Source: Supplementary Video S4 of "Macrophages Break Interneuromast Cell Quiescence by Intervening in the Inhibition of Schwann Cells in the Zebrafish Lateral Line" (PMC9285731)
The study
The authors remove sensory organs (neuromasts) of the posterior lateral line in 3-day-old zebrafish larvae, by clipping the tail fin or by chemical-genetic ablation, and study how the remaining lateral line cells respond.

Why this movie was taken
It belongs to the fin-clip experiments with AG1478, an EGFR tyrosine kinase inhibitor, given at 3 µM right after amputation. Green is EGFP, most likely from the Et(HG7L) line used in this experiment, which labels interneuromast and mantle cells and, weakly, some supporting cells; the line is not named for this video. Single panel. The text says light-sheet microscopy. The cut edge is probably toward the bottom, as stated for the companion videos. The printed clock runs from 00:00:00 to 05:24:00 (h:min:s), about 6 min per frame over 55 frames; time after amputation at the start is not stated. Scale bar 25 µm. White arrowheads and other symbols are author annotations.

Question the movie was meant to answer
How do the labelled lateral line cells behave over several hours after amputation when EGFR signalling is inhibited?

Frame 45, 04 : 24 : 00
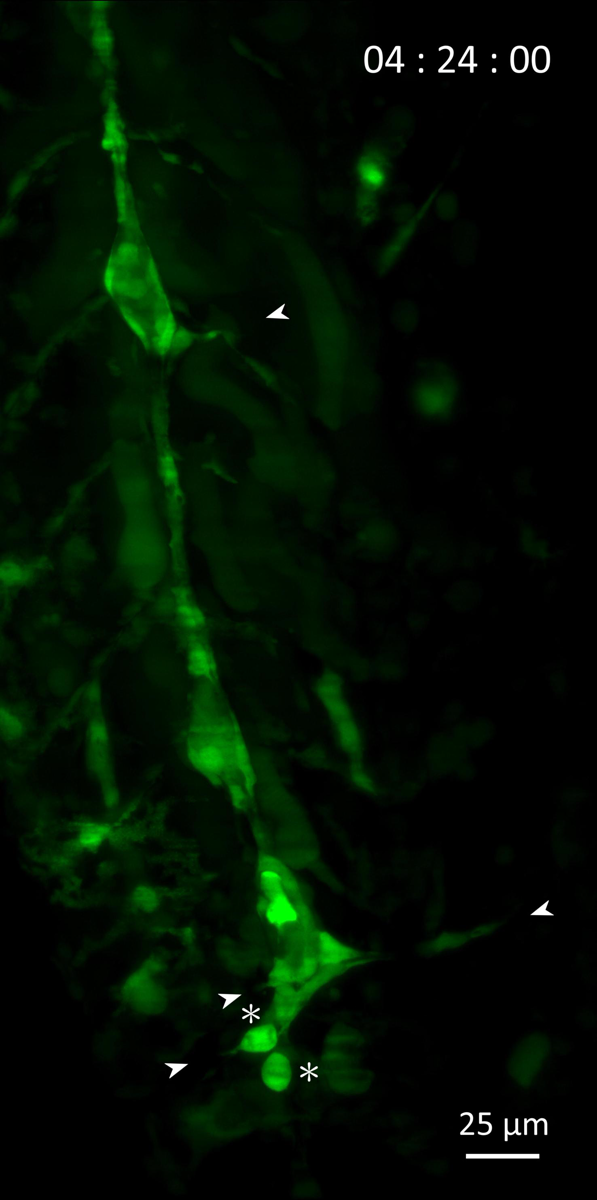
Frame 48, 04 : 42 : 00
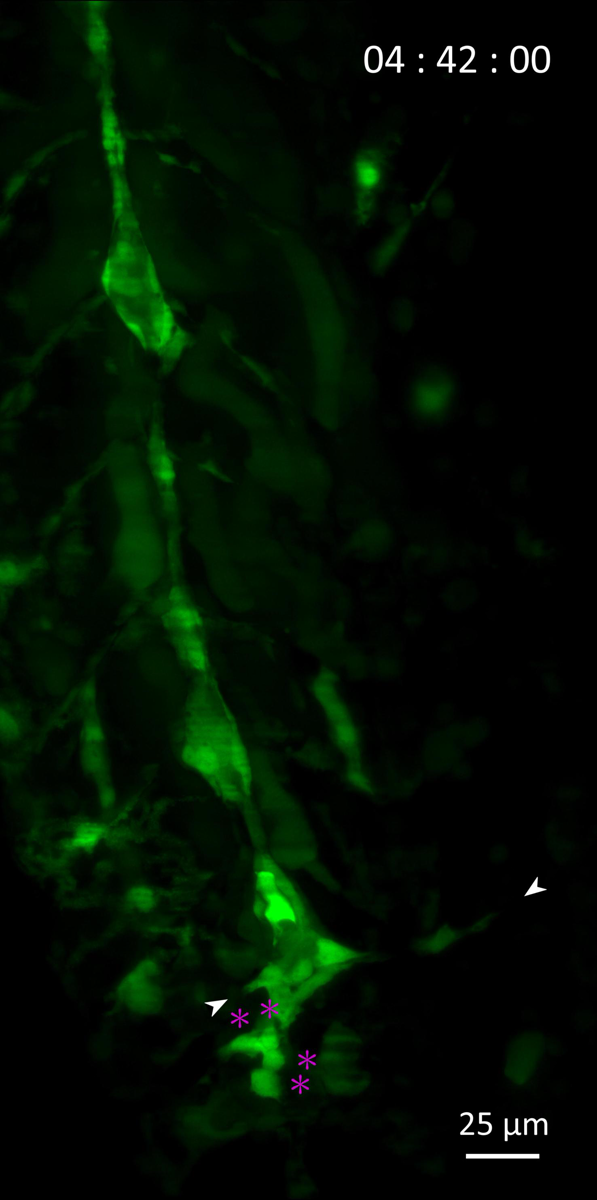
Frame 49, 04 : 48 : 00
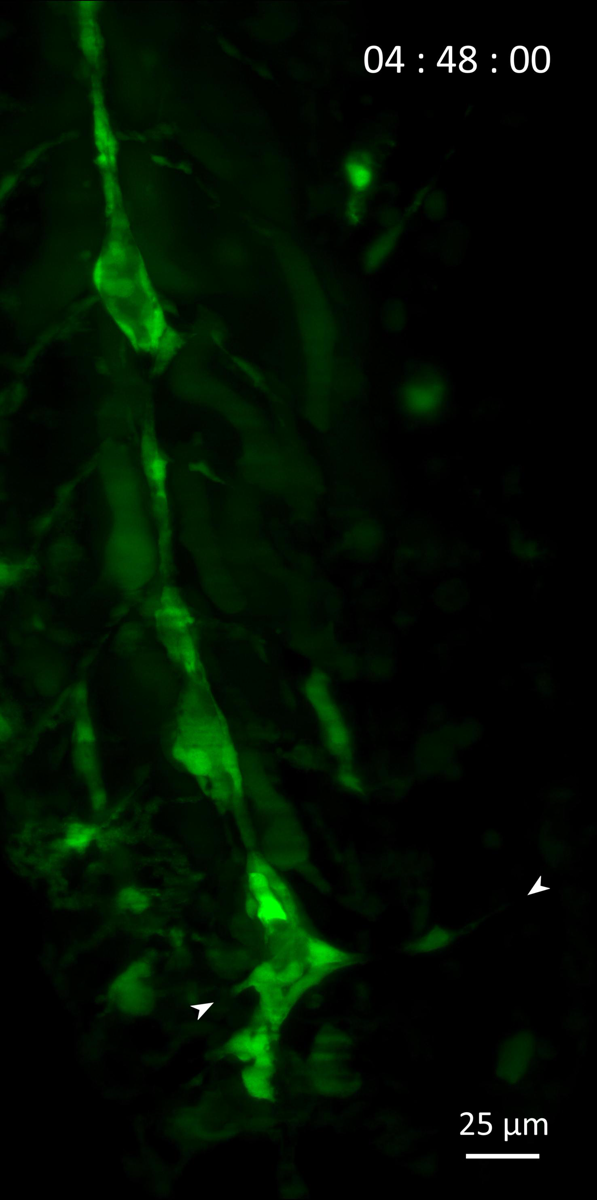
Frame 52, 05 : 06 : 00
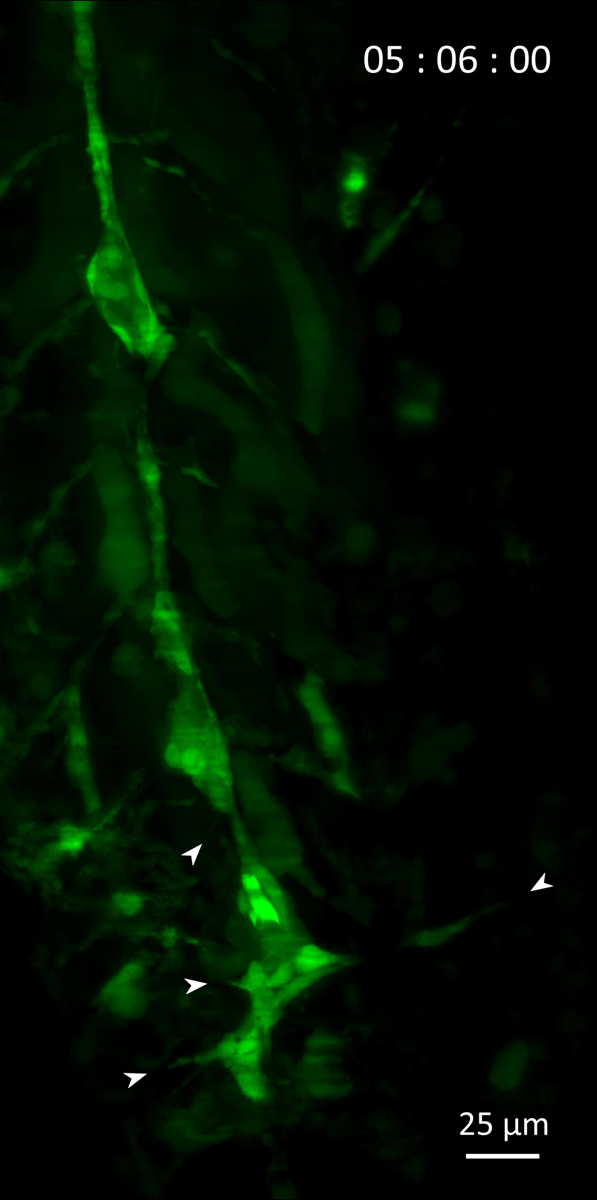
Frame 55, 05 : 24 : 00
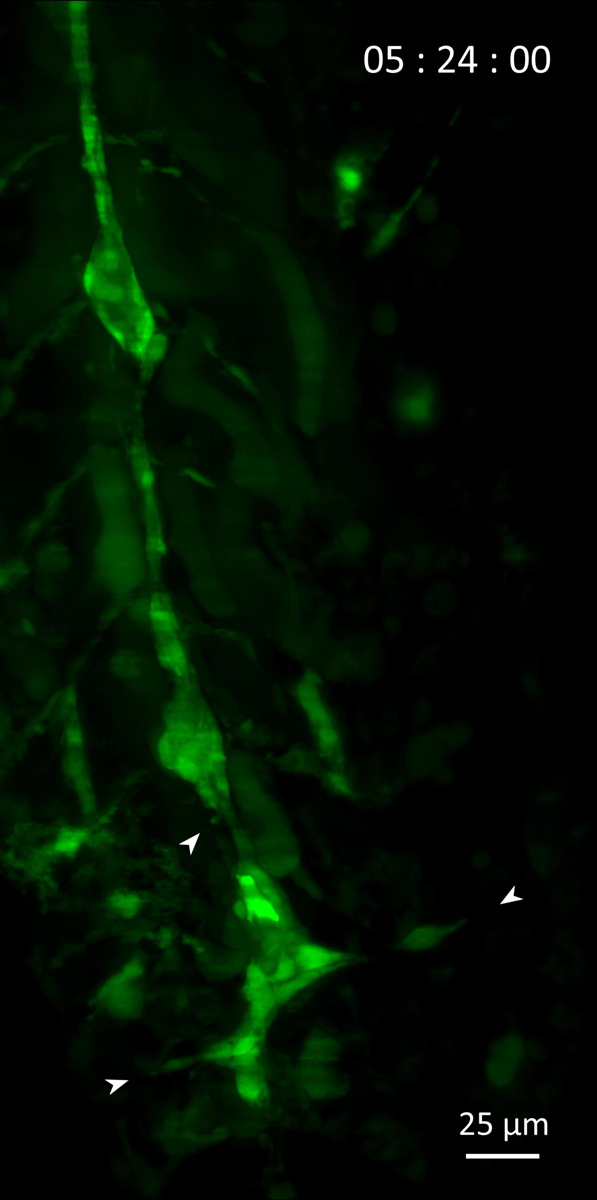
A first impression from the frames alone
A follower cell appears to take over probing while the leading cells divide, then gives it back. Seen: the two leading cells lose their long processes and round by about 4:12-4:24. From about 4:24 a spike appears on the previously quiet flank just above them. It hooks, gains a knobbed tip at 4:54, and is gone by 5:12, as a probable daughter regrows a process to about 20 µm. Inference: the group may keep a limited number of protruding cells, so that mitosis of the leaders briefly releases a neighbour from inhibition (through tension, contact or Notch-like signalling). In other collectives, leader identity can be swapped. Counter-evidence: there is only one handover, and the upper and lower swollen bodies also make spikes between 4:12 and 4:54, so a general burst of protrusion is possible.

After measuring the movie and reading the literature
Neighbour's spike during leader divisions: probably coincidence
In one drug-treated fish, while two cells at the tip of a regenerating sense-organ chain rounded up and divided, a nearby cell put out a 10-micrometre finger for about 45 minutes; this happened once, and such fingers appear equally often away from divisions, so it looks like chance rather than a handover of leadership.

What cannot be tested comes first. This is one spike, one paired leader division and one fish, with no membrane or nuclear label and no perturbation. Cause is untested.

What is seen is clear. At the end of a regenerating lateral line chain in an AG1478-treated, tail-clipped larva, two lead cells thin and withdraw their processes, are round by frames 43-45 and have four daughters by 46-48. A neighbouring lobe 17-20 µm away puts out a finger. Its edge had been flat for 42 frames (271.8 ± 2.5 px). It reaches 3 µm at frame 44, about 10 µm at 49-50, and is gone by 53. One mask value at frame 53 disagrees, and is judged a mask error.

The phrase 'takes over, then gives it back' does not fit. The left daughter already reaches further out than the finger by frames 46-47, while the finger is still growing. The right corner of the group also keeps a short thin process throughout. The longer piece beyond it is separated by a dim gap and may be another cell, so the argument that protrusion never stopped is weaker than the arrowheads suggest.

Does dividing release protrusion? Among nine other author-marked protrusion onsets, five fall within three frames of a marked division, against 4.8 expected by shifting the times (P = 0.57). The test is weak, because divisions cover over half the movie, but shows no link. This flank produced no spike after nine earlier division times; that result cuts both ways, since those mothers were not the extended leaders. Seven of nine onsets precede frame 42, with leaders extended, though mostly in other groups along the chain. In two of three companion movies side spikes coexist with an extended tip. The only other division of a protruding end, in the upper group, kept its process and gave no neighbour spike.

Against my reading stands the timing: the only spike on a long-quiet flank begins within one or two frames of the only leader rounding. A mechanical nudge from the rounding neighbours is therefore the leading rival (17%); a quota or Notch-like release is less likely (8%).

The paper marks both the spike and the divisions and describes them together as hyperactive protrusion and division, without relating them; Figures 1 and 3 and all supplementary legends add nothing on this. In trunk neural crest chains, 16 of 19 dividing leaders are not overtaken and a front daughter resumes the lead. Regrowth from a daughter here resembles that.

Conclusion: a real finger, already annotated by the authors, with no evidence of leadership handover beyond a single coincidence.

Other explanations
1. Released inhibition / protrusion quota with handback (first reader): about 8%, resting on 1 of 1 event. For: timing; site quiet beforehand. Against: right corner keeps its thin process; daughter's reach overlaps the growing spike; Notch or any inhibition untested.
2. Local mechanical effect of two neighbours rounding (slack, space, tension): about 17%. For: same flank, 17-20 µm away, onset within 1-2 frames. Against: single event. Rounding of cells inside the same group at frames 9-14 and 37-42 gave no spike, but these were not protruding leaders. The upper group's protruding end divided at frames 7-12 with its process still marked and no neighbour spike: 0 of 1.
3. Late spreading or movement of the spike's own cell: about 3%. Its lobe lies where the frame 9-14 mitosis occurred 3 h earlier; lineage not traced.
4. Spike belongs to a dividing leader or an overlying cell: about 2%. Against: it joins a lobe above the round cells. Projection without membrane label, so not excluded.
Drift, focus or display artefact: rejected.

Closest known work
Nearest: PMC4893160 (Richardson 2016, passages opened). Zebrafish trunk neural crest leaders stall and divide; 16/19 are not overtaken and the front daughter becomes the new leader; in the 3 exceptions the new leader came from premigratory cells, not followers. Same: leader mitosis in a chain, a daughter resuming. Differs: tissue; position rather than protrusion measured. Left as new: only a follower's transient spike timed to leader rounding, seen once.
PMC9129880 (Alhashem 2022, passages opened): Notch sets leader identity; leaders are overtaken when it is blocked. No mitosis-timed spike in passages read.
PMC7619237 (passages opened): endothelial tip cells either withdraw filopodia and round, or keep processes in mitosis. Same: leader retraction. No neighbour response in passages read.
PMC4823859 (Sánchez 2016, passages opened): interneuromast cells divide and rebuild neuromasts, also with AG1478; no protrusion analysis in passages read.
PMC4654812, PMC6718686: abstracts only; leader competition and restriction of protrusion are known ideas.

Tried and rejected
The right-hand distal process as proof that a long protrusion persisted: weakened after checks showed a dim gap; only the pointed corner with its short process is kept. A random-rate estimate (0.49 chance of some other onset in a four-frame window) is superseded by the shift test. Automatic leader length: too broken to plot. Lineage of the spike cell: not traceable without nuclear labels. Video 3 frame 9 neck spike: no marked division, not counted. Onset and division times rest on the authors' annotation, grouped by me.

